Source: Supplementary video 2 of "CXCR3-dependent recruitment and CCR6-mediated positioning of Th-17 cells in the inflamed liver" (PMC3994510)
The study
The authors ask which adhesion molecules and chemokine signals bring IL-17-secreting T cells (Th17 and Tc17) from the blood into the inflamed liver and position them there, using human tissue and cells and two mouse models of liver injury.

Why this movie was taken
It is the blocking-antibody condition in the chronic injury model. C57BL/6 mice received repeated carbon tetrachloride (CCl4) for several weeks, then an antibody against IP-10 (CXCL10, a ligand of the chemokine receptor CXCR3). Mouse Th17 cells generated in culture were labelled with the green dye CFSE and infused (5 million cells), and the liver was filmed in the living animal by intravital fluorescence microscopy with a CCD camera. Single green channel, one field; the paper does not say what the diffuse green tissue signal is. Frame interval and start time are not stated. Scale bar 100 µm. A companion movie shows CCl4 injury without the IP-10 block.

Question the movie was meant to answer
How do the labelled Th17 cells behave in the vessels of the CCl4-injured liver when IP-10 is blocked?

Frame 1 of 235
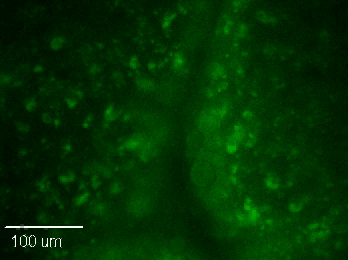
This is the liver of a living mouse after weeks of CCl4. Hepatocytes around the central veins convert CCl4 into toxic radicals and die, and repeated rounds bring inflammation and scarring. Blood normally percolates from portal vessels through narrow sinusoids to the central veins, slowly enough for lymphocytes to touch the endothelium and Kupffer cells. Inflamed liver cells can make IP-10, which, held on the endothelium, engages CXCR3 on T cells; in other systems such signals activate integrins and turn brief contact into firm arrest. With IP-10 neutralised, the experiment asks whether infused Th17 cells still stop or are carried through.

A single frame cannot separate arrested from flowing cells. Many compact bright bodies, roughly 10–20 µm across, lie scattered or clustered in the parenchyma on both sides of a dark band. The smaller ones fit CFSE-labelled Th17 cells, but the larger, crescent-shaped or clumped ones could be several cells together or autofluorescent macrophages loaded with debris, common after CCl4. The dim tissue glow is probably hepatocyte autofluorescence, and the pale discs about 30 µm wide beside the band may be swollen hepatocytes. The band may be a venule or a scarred septum; moving cells would help decide. Bodies that stay put will not by themselves prove adhesion.

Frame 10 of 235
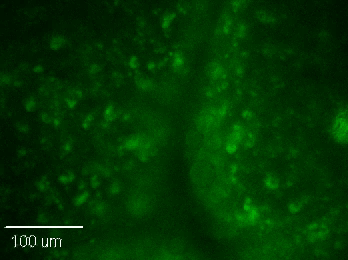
A labelled body has come into view at the edge of the parenchyma and is travelling along that edge. It first shows as a dim smear two frames earlier and moves about 20–30 µm per frame; without a frame interval this gives no speed. It is probably CFSE-labelled material carried by blood, but its visible part is already about 40 µm tall, far larger than one lymphocyte. A clump of infused Th17 cells could be that large, and so could a single cell blurred by lying out of focus, which its grainy texture suggests. Drifting material on the liver surface is another possibility.

Across the dark band, a diffuse glow some 80 µm wide has gathered among the stationary bodies since about frame 6, perhaps another labelled cell far out of focus.

The scattered bodies and pale discs keep their positions relative to one another, sharing only slight tissue shifts. They are therefore held in place over this stretch, whether as arrested T cells or resident autofluorescent cells. No labelled cell crosses the dark band, so its identity as a venule remains unproven, and the effect of the IP-10 block cannot yet be judged.

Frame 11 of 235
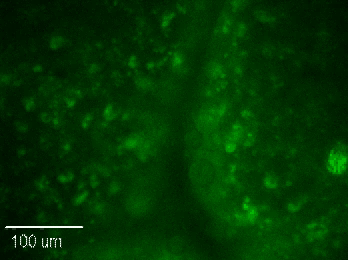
The bright body is still travelling rather than lodging. It has moved about 40 µm in one frame, now mostly along the tissue roughly parallel to the dark band, with only a slight further shift inward. The neighbouring bodies and pale discs barely shift, so the body moves independently of the tissue. Such a long step is far beyond their small shared shifts and fits passive carriage better than crawling, though without a frame interval this stays a guess.

The body is now brighter and more sharply bounded, probably because it has come closer to focus, yet it still measures at least 25 by 35 µm and stays grainy. Motion could stretch it along its path but not across, so defocus of one CFSE-labelled Th17 cell probably accounts for much of its breadth; a small clump is the alternative. Mouse sinusoids are usually under 10 µm wide, so a rigid clump this size would need a larger vessel, and none is outlined here. Drift over the liver surface remains possible, and one passing body cannot show that blocking IP-10 prevented arrest.

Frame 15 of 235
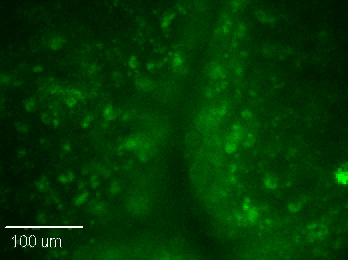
The labelled body has slowed sharply but not arrested. After jumping about 40 µm in one frame, it nearly stands still around frames 12–13, then slips on, so that it advances only about 20 µm over these four frames, still along the tissue edge and slightly outward, while neighbouring bodies hold their places. Slowing could mean adhesive contact with endothelium, a tight sinusoid, sluggish local flow, or material settling onto the liver surface; the frames do not separate these.

As it slows, the body condenses from roughly 35 to 20 µm tall and brightens, first at its lower side. Part is now cut off by the field edge, but the rest looks like a fluorescent cell coming into focus. This strengthens the reading of a single blurred CFSE-labelled Th17 cell, or a few together, which is also a size a sinusoid could pass.

Across the dark band, the diffuse glow has gathered into a brighter grainy patch about 40 µm wide among stationary bodies, probably a second labelled cell out of focus.

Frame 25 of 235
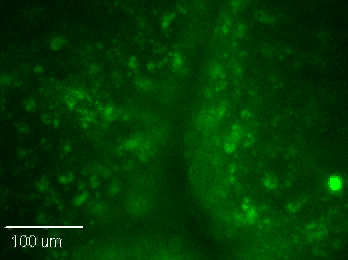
The labelled body has settled into a slow creep, so it now looks like a cell held by its surroundings rather than swept along by blood. It moves roughly 10 µm over these ten frames, mostly inward from the tissue edge, against about 40 µm in one frame earlier, while the neighbouring bodies stay put. Intermittent adhesion or crawling on endothelium would give this pace, but so would squeezing through a narrow sinusoid or near-stagnant flow; its rounded outline shows no clear crawling shape. If it is adherent, IP-10 neutralisation has not abolished contact, and other chemokines or integrin ligands could be holding it.

Now fully in view, it is compact and under about 20 µm across, an overestimate because glare widens so bright a signal. That favours one CFSE-labelled Th17 cell, or two together, over a large clump.

Across the band, the grainy patch shifts some 10–15 µm toward the band, brightens until about frame 19 and then keeps both its place and its brightness. That supports a second labelled cell, out of focus, which has also been held.

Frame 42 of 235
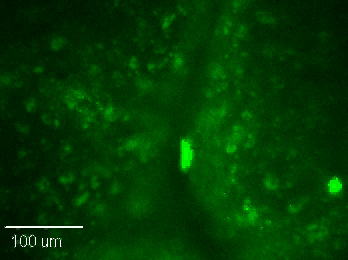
The dark band is carrying blood: a CFSE-labelled Th17 cell has entered it and is swept along its length, favouring a venule over the scarred septum I left open. It can be followed in five successive frames, from the field boundary to the pale discs, at roughly 50 µm per frame on average, faster at first and slower where it skirts the margin. In full view it is a streak about 40–45 µm long aligned with the vessel, because the cell moves during the exposure. By the latest frame it runs along the margin beside the pale discs, but still streaked, so nearness to the wall has not become arrest.

The first parenchymal cell finished creeping by about frame 28 and has kept its place among its neighbours since, so it has stopped, by adhesion or by lodging in a sinusoid. The grainy patch across the venule is likewise unmoved and is probably a second retained cell, deeper than focus. Two stopped cells and one passing cell show that IP-10 neutralisation leaves some retention possible, but not how much.

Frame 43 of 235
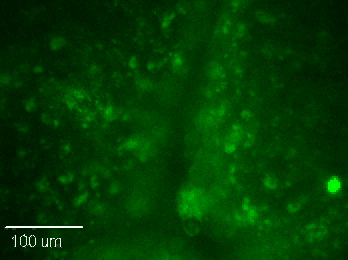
The labelled Th17 cell in the venule is still being carried by blood and has not caught on the wall it was skirting. What is probably the same cell now appears about 60 µm further along the margin, close to the earlier estimate of roughly 50 µm per frame. Its approach to the pale discs therefore did not become firm arrest, although a single step cannot rule out brief contact.

The cell's signal has changed from a bright streak about 17 µm wide to a dim patch 35–40 µm wide. Motion along the vessel cannot broaden it sideways this much, so the cell has probably moved out of the focal plane, perhaps as the venule dips or curves deeper. The faint ring just ahead, about 20 µm across, may be defocus or compression and is not clear evidence of a second cell.

The stopped cell shifts only with its neighbours and remains held. Weakened adhesion after IP-10 neutralisation could explain the passing cell, but so could ordinary fast venular flow.

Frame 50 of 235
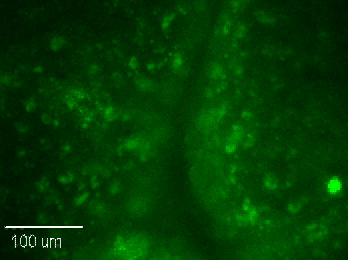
The venule has cleared its passing Th17 cell without keeping it. One frame after the broad patch appeared, no labelled body remains on the wall or beside the pale discs, and none arrests there over this interval. Leaving view needed a step near 70 µm, slightly longer than earlier ones, or a dive out of focus. The faint ring vanished with the patch, so it was probably part of that cell's image.

A second labelled body then edges in from the field boundary across the band, advancing perhaps 10–15 µm in the latest frame, roughly against the direction the first cell travelled. It is therefore probably in another vessel or plane, though the same cell drifting back is not excluded. At about 45 by 30 µm it looks like an out-of-focus cell or small clump, since so short a step explains little smearing.

The stopped cell holds its place among its neighbours, so firm retention of one cell persists under IP-10 neutralisation.

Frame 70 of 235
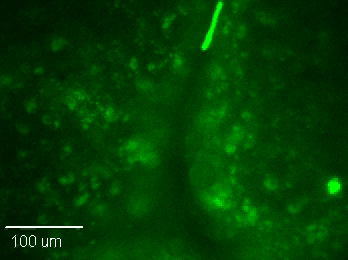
CFSE-labelled Th17 cells are now converging on the venule through the parenchyma on both sides of it. On the retained cell's side, one enters at frame 59 along the edge path the first cell used, but does not stop: it covers about 200 µm in ten frames, 12–38 µm per frame, along a nearly straight path to the venule margin. That fits slow carriage through a sinusoid toward a central venule. At the margin it has become a broad, dim patch, probably deeper than the focal plane; neither entry nor arrest is seen. Across the venule, another defocused cell has come some 35 µm closer in the latest frame.

A third cell is in the venule itself, smeared into a streak at least 60 µm long and only 6–7 µm wide. It moves much faster than the sinusoidal cells, as expected where channels converge. The body at the field boundary drifted about 45 µm toward the venule by frame 53 while fading, so that side probably drains into it too.

A broad defocused patch near the retained cell barely moves from frames 52 to 58, then sinks from view by about frame 62, possibly a brief hold at depth. The retained cells still hold. Transit without arrest fits IP-10 neutralisation but needs the unblocked comparison.

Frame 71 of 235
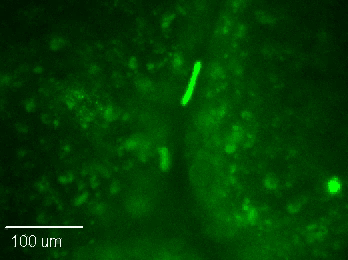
A CFSE-labelled Th17 cell is riding the venular bloodstream without holding to the wall. Its streak moves about 75–80 µm in one frame, nearly end to end with its last position, and stays at least 60 µm long, so there is no sign of braking. At only 6–8 µm wide it fits a single lymphocyte. It is only somewhat faster than the earlier venular cell, which covered about 65 µm in a frame along this same upstream stretch.

Further down the venule, a second cell appears at the far margin as a dimmer streak about 30 µm long. It is the cell that was approaching through the parenchyma on that side: the patch there has gone, and the streak continues its path at much the same step, about 30 µm. A sinusoid therefore feeds the venule here, which supports drainage into a central venule. Being shorter, the streak suggests slower flow near the wall.

The defocused patch by the near margin has faded to a dim trace a little further downstream, so that cell was not arrested either. The retained cells still hold.

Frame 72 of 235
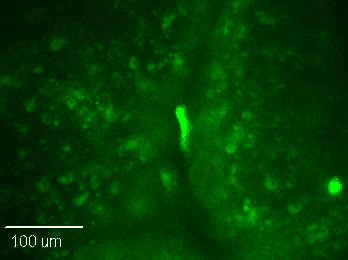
The venule keeps sweeping both CFSE-labelled Th17 cells downstream, and neither has arrested. The faster cell advances about 58 µm, and its new streak begins close to where the last one ended. The exposure therefore fills most of the frame interval, so each streak records nearly the whole path and a long stop would show as a bright spot. Its upstream end is brightest, but the rest dims and widens gradually, fitting descent out of focus better than a pause. The streak also bends with the venule toward the pale discs. The earlier venular cell also slowed along this stretch, so the smaller step probably reflects local flow rather than adhesion.

The second cell moves about 26 µm along its margin and becomes a fainter, broader patch. That is less than half the other's pace, consistent with slower flow near the wall, though brief adhesive contacts could contribute. It has turned from its path out of the parenchyma to run downstream, as a cell newly entered from a sinusoid should. The retained cells still hold.

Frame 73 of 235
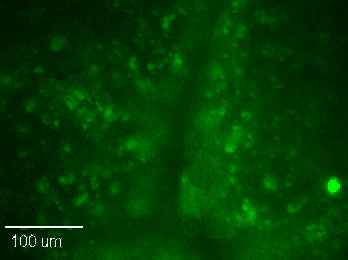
The venule is carrying its Th17 cells out of the focal plane, with no arrest on the stretch where the streak lay. The fast cell's sharp streak is gone, and a dim patch about 55 µm long and 30 µm wide now lies further downstream beside the pale discs, its centre roughly 90 µm from the streak's. If that is the same cell, it has not slowed, and its CFSE signal has spread because the cell is deeper. The cell at frame 43 broadened along this same stretch, so the venule itself probably dips here.

The slower cell's patch has also disappeared, so that cell was not held at its last position. At its previous pace it would lie near the new patch, which may therefore contain both cells. A faint 20 µm ring again precedes the patch, as at frame 43, favouring defocus over another cell.

The stopped cell shifts only with its neighbours, so retention under IP-10 neutralisation persists for that one cell.

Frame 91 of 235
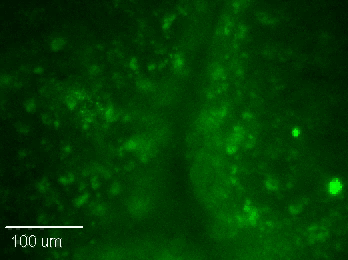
A second CFSE-labelled Th17 cell has now come to a near halt in focus in the parenchyma, so IP-10 neutralisation has not prevented sinusoidal retention of this cell either. It comes into view at about frame 83 as a dim body, then draws a curved streak about 30 µm long, fitting blood-borne travel along a sinusoid bending around hepatocytes. One frame later it is a compact bright spot just beyond the streak's venule-side end, and over the next five frames it creeps only about 8 µm, slowing as it goes. So sharp a stop suggests integrin-dependent adhesion through other signals, but lodging in a narrow or scarred sinusoid would look the same, and so few frames cannot establish lasting arrest.

At 10–12 µm across, the newcomer fits a single lymphocyte. The first stopped cell, nearly twice as wide and still held about 85 µm away, could therefore be two cells together.

The venule cleared its defocused patch early in the interval, leaving no cell on its wall. In the last two frames another labelled body comes in from the field boundary toward the venule's downstream end and is already dimming there. Flow therefore reaches that end from more than one direction. So far, visible stopping is confined to parenchyma.

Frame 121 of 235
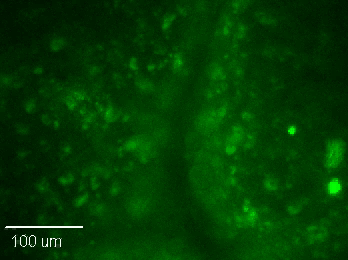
The parenchyma is now firmly holding its second in-focus CFSE-labelled Th17 cell. That cell creeps about 3 µm further toward the venule, relative to the first stopped cell, within about five frames, then keeps its place for the remaining twenty-five. A short advance before the hold fits adhesion strengthening after contact, or a cell pushed along until its sinusoid became too narrow. CXCR3's other ligands or integrins could be responsible.

Another labelled body has come down the tissue edge since frame 119 and now lies about 40 µm from the first stopped cell. It follows the path taken by that cell and by the cell that passed through from frame 59, so one feeding sinusoid has probably delivered all three. It is dim, grainy and roughly 25 by 37 µm, much as the first cell looked on arrival. Motion could explain the length but not the width, so it is probably out of focus. Whether it stops is not yet shown.

The venule still carries cells: around frames 115–116 one slips in from the field boundary at its downstream end and fades within two frames.

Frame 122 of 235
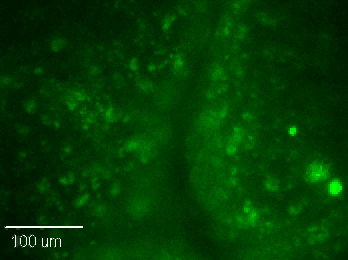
The labelled newcomer is passing the first stopped cell rather than lodging with it. Its centre moves about 30 µm in one frame, turning inward from the tissue edge toward the venule, while both retained in-focus Th17 cells share only a shift of 1–2 µm. It now lies about 30 µm from the first stopped cell, on its venule side. The two cells shared a path down the tissue edge and part only here, so the feeding sinusoid probably branches just before the held cell; the cell that passed from frame 59 also turned inward here. Blood still seems to flow around the held cell, although drift over the liver surface is not excluded.

The newcomer's signal is brighter and rounder, now about 30 by 28 µm, with a brighter core. It is still far too broad for a single lymphocyte in focus, so defocus probably dominates. Less elongation could mean it is slowing, perhaps on endothelial contact, but one frame cannot show arrest under IP-10 neutralisation.

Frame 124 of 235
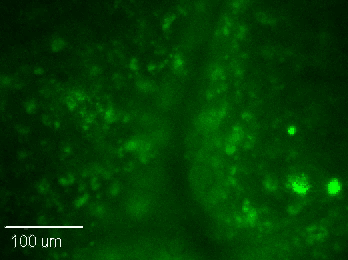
The parenchyma is braking the labelled newcomer abruptly. It first travels another 27 µm or so toward the venule, as fast as before, then shifts only about 2 µm relative to the first stopped cell, now roughly 45 µm away. Its rounder outline at frame 122 was therefore not a sign of slowing, as I suggested. A drop this sharp between neighbouring frames fits adhesive capture or wedging in a narrowed sinusoid; a local fall in flow seems less likely but is not excluded. If adhesion is responsible, it is working while IP-10 is neutralised.

The cell's CFSE signal stays about 28 µm wide but brightens, mostly on one lower side, as the first cell's did while it slowed. Less smearing concentrates its light, and it may be nearing the focal plane. One near-still step is not stable arrest, since the first cell crept on after braking. The two retained cells still hold.

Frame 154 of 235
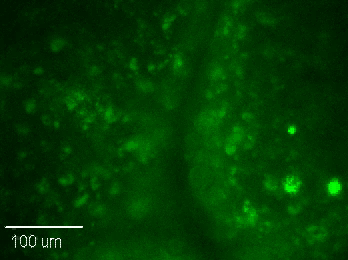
The parenchyma now holds a third in-focus or nearly in-focus CFSE-labelled Th17 cell, so retention in sinusoids is recurring despite IP-10 neutralisation. The newcomer pauses for about six frames, slips some 7–9 µm toward the venule by frame 134, creeps perhaps 2 µm more, then keeps its place for about fifteen frames. Like the first two cells, it brakes, advances slightly and then holds. That sequence fits brief contact maturing into integrin-dependent arrest, but also a cell nudged by blood into a narrowing. It settles beside a dim resident body on its venule side, perhaps a macrophage it touches, although the two may lie at different depths.

Its signal contracts from about 30 to 25 µm wide and becomes round but grainy, so it remains probably out of focus. Holding this long makes my alternative of drift over the liver surface less likely.

The venule stays open: at frames 141–142 another labelled body enters from the field boundary, moves about 50 µm toward the venule's downstream end and is gone a frame later, leaving no cell on the wall. The earlier cells still hold.

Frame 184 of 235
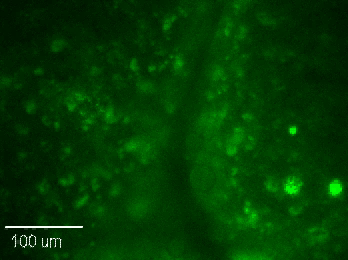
The parenchyma keeps hold of all three bright CFSE-labelled Th17 cells while blood still carries other labelled cells past them. Over thirty frames the three share only a 1–2 µm shift with the resident bodies, so the third cell has stopped slipping and none visibly crawls.

Traffic continues around them. At frames 169–170 a thin, dim streak runs down the venule upstream of the pale discs and leaves nothing on the wall. At frames 175–177 a broad, defocused body sweeps from the field boundary across the parenchyma on the retained cells' side, about 120 µm in one frame, and next appears beside the pale discs as a bright streak in the venule, probably the same cell. Nothing remains a frame later. In the latest frame another body enters from the boundary near the venule's downstream end. The tissue holding the cells is therefore still perfused nearby.

Venular cells move 50–80 µm per frame; if flow here resembles the 0.8 mm per second measured in rat postsinusoidal venules [PMC1550823], thirty frames last only seconds, longer if flow is slower. CD8 T cells crawl in mouse sinusoids at about 3–9 µm per minute [PMC3743839], so stillness here does not exclude crawling. Adhesion through signals other than IP-10 and mechanical lodging remain unresolved.

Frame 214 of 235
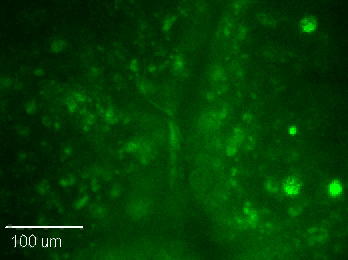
The venule is receiving a CFSE-labelled cell from a side branch, the clearest sign yet that it collects blood. The approach shows the direction: from frame 210 a defocused body crosses the parenchyma on the far side from the bright retained cells, by 213 it is passing the grainy retained patch with a tail pointing at the venule, and in the latest frame a continuous trace curves some 50 µm out of the parenchyma, then bends and runs some 90 µm along the venule toward the pale discs. This is probably a sinusoid draining into a central venule. If one Th17 cell drew the whole trace, it covered about 140 µm in a frame, roughly twice the usual venular pace; two cells in succession would also explain it. The trace brightens at the junction, where a cell may slow or come nearer focus.

On the other side, another cell enters the parenchyma at frame 212 and moves about 24 µm in the latest frame to lie about 135 µm from the second retained cell. It is now grainy, about 20 µm across and unsmeared, so it has slowed, but one sighting cannot show arrest. The retained cells still hold, so passage and retention coexist under IP-10 neutralisation.

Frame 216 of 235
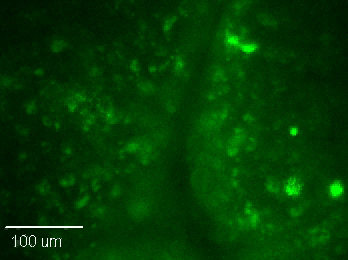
The parenchyma has let its latest CFSE-labelled Th17 arrival go, so the near-stillness at frame 214 was a pause of about a frame, not arrest. In the next frame the rounded body becomes an arched streak about 45 µm long, starting where it had paused and running toward the venule. One frame later the signal lies some 65 µm further on, at the venule margin. The curved path fits carriage along a sinusoid toward the venule, although entry is not yet seen. Transient adhesion that failed to mature would look like this, as expected if blocking IP-10 weakened integrin activation, but so would a cell squeezing past a narrowing or a moment of slack flow.

At the margin the signal has two bright lobes joined by a faint bridge. One cell may have slowed twice during the exposure, or two cells may be travelling together.

The side-branch trace has gone, leaving only a faint streak further down the venule for one frame and no new cell at the junction, so its brightening there was not arrest. The bright retained cells still hold, sharing a shift of about 2 µm.

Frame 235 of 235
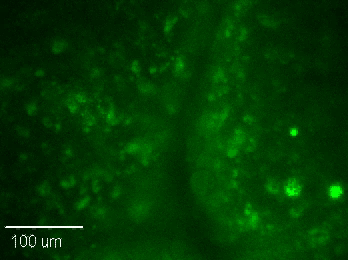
The venule carries off the two-lobed Th17 signal: one frame later it is a broad smear about 65 µm long lying downstream along the venule, and a frame after that it is gone. Whether one cell or two, the slowing at the margin did not become arrest. A faint curved trace about 100 µm long then passes close to the bright retained cells at frame 218, and at frames 231–232 another body enters from the field boundary and fades at the venule's downstream end, so perfusion continues around the held cells.

The parenchyma ends the movie holding the same three bright CFSE-labelled cells, with movement between them near tissue sway, and the grainy patch across the venule, probably a fourth held at depth. Every visible lasting hold has been in parenchyma, probably in sinusoids, where slow flow, narrow bore and scarring favour both adhesion and lodging. The many dimmer bodies have kept their places throughout, and in-focus labelled cells outshine them, so they are more likely resident autofluorescent cells than arrested Th17 cells, though deep labelled cells remain possible.

Neutralising IP-10 therefore leaves some retention, perhaps through other CXCR3 ligands, integrins or trapping, while most labelled cells seen in motion pass. Whether it reduced arrest requires counts matched for delivery with the unblocked condition.

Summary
After repeated CCl4, blood carries infused CFSE-labelled Th17 cells through this liver, and some stop in the parenchyma while anti-IP-10 is present. A defocused patch across the venule gathers from frame 6, settles by about frame 19 and stays to the end, probably a cell held at depth. A bright cell enters at frame 8, brakes at frames 12–15, creeps and is held from about frame 28. Another stops at frames 86–96 and a third brakes at frame 124; each slips roughly 10 µm before holding. All remain at frame 235.

The dark band proves to be a collecting venule, probably central. Cells sweep along it at about 45–90 µm per frame (frames 38–43, 70–73, 169–170). Others reach it through the parenchyma on both sides (59–70, 69–72, 175–177, 210–217), and a series comes in from the field boundary toward its downstream end (47–53, 90–91, 115–116, 141–142, 184–185, 231–232). They converge on that end and fade, so the vessel probably dives there. None lodges visibly on its wall.

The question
Partly. With IP-10 neutralised, Th17 cells both pass and stay: at least fourteen passages are seen, against three clear holds and one probable hold at depth. The block therefore does not abolish retention, and no arrest is seen in the venule.

The movie cannot show whether the block reduces retention. The companion CCl4 movie without the block starts almost empty and comes to hold about 25 labelled bodies in a field nearly four times larger, roughly 40 per square millimetre against about 27 here. That fits a reduction, but the companion also receives a far denser early burst of cells, at half the magnification and in one field, so delivery alone could explain it. Nor can the movie separate adhesion from mechanical lodging, or, without a frame interval, show how long arrest lasts or whether cells crawl.

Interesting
1. The three clear holds share a sequence: the cell brakes abruptly, slips about 10 µm, then holds (frames 12–28, 86–96, 124–140). Adhesion could be strengthening, or blood could be wedging cells into narrowings. The sequence is clear but its cause is not. Co-infuse inert, similarly deformable cells of equal size, and block VCAM-1 or LFA-1, with the endothelium labelled.

2. Three cells enter by the same path along the tissue edge (frames 8–11, 59–61, 119–121); two stop and one runs through to the venule. The same feeding route can therefore both hold and pass Th17 cells, so differences between cells or a branch just downstream may decide. The three clear holds also lie within about 90 µm of one another, which could mark a local niche or chance. Map many fields with plasma dye, collagen imaging and staining for adhesion molecules and chemokines, including CXCL9, which is found on sinusoidal endothelium in another liver-injury model [PMC4460118].

3. One cell slows for about a frame at 214, then is carried to the venule by 217, and a defocused one barely moves from 52 to 58 before sinking from view. Adhesion may have failed to mature without IP-10, or the cells squeezed past narrowings. The release of the first is certain, its cause unknown. Compare pause lengths and release rates with control antibody and CXCR3-deficient Th17 cells, using faster timed imaging.

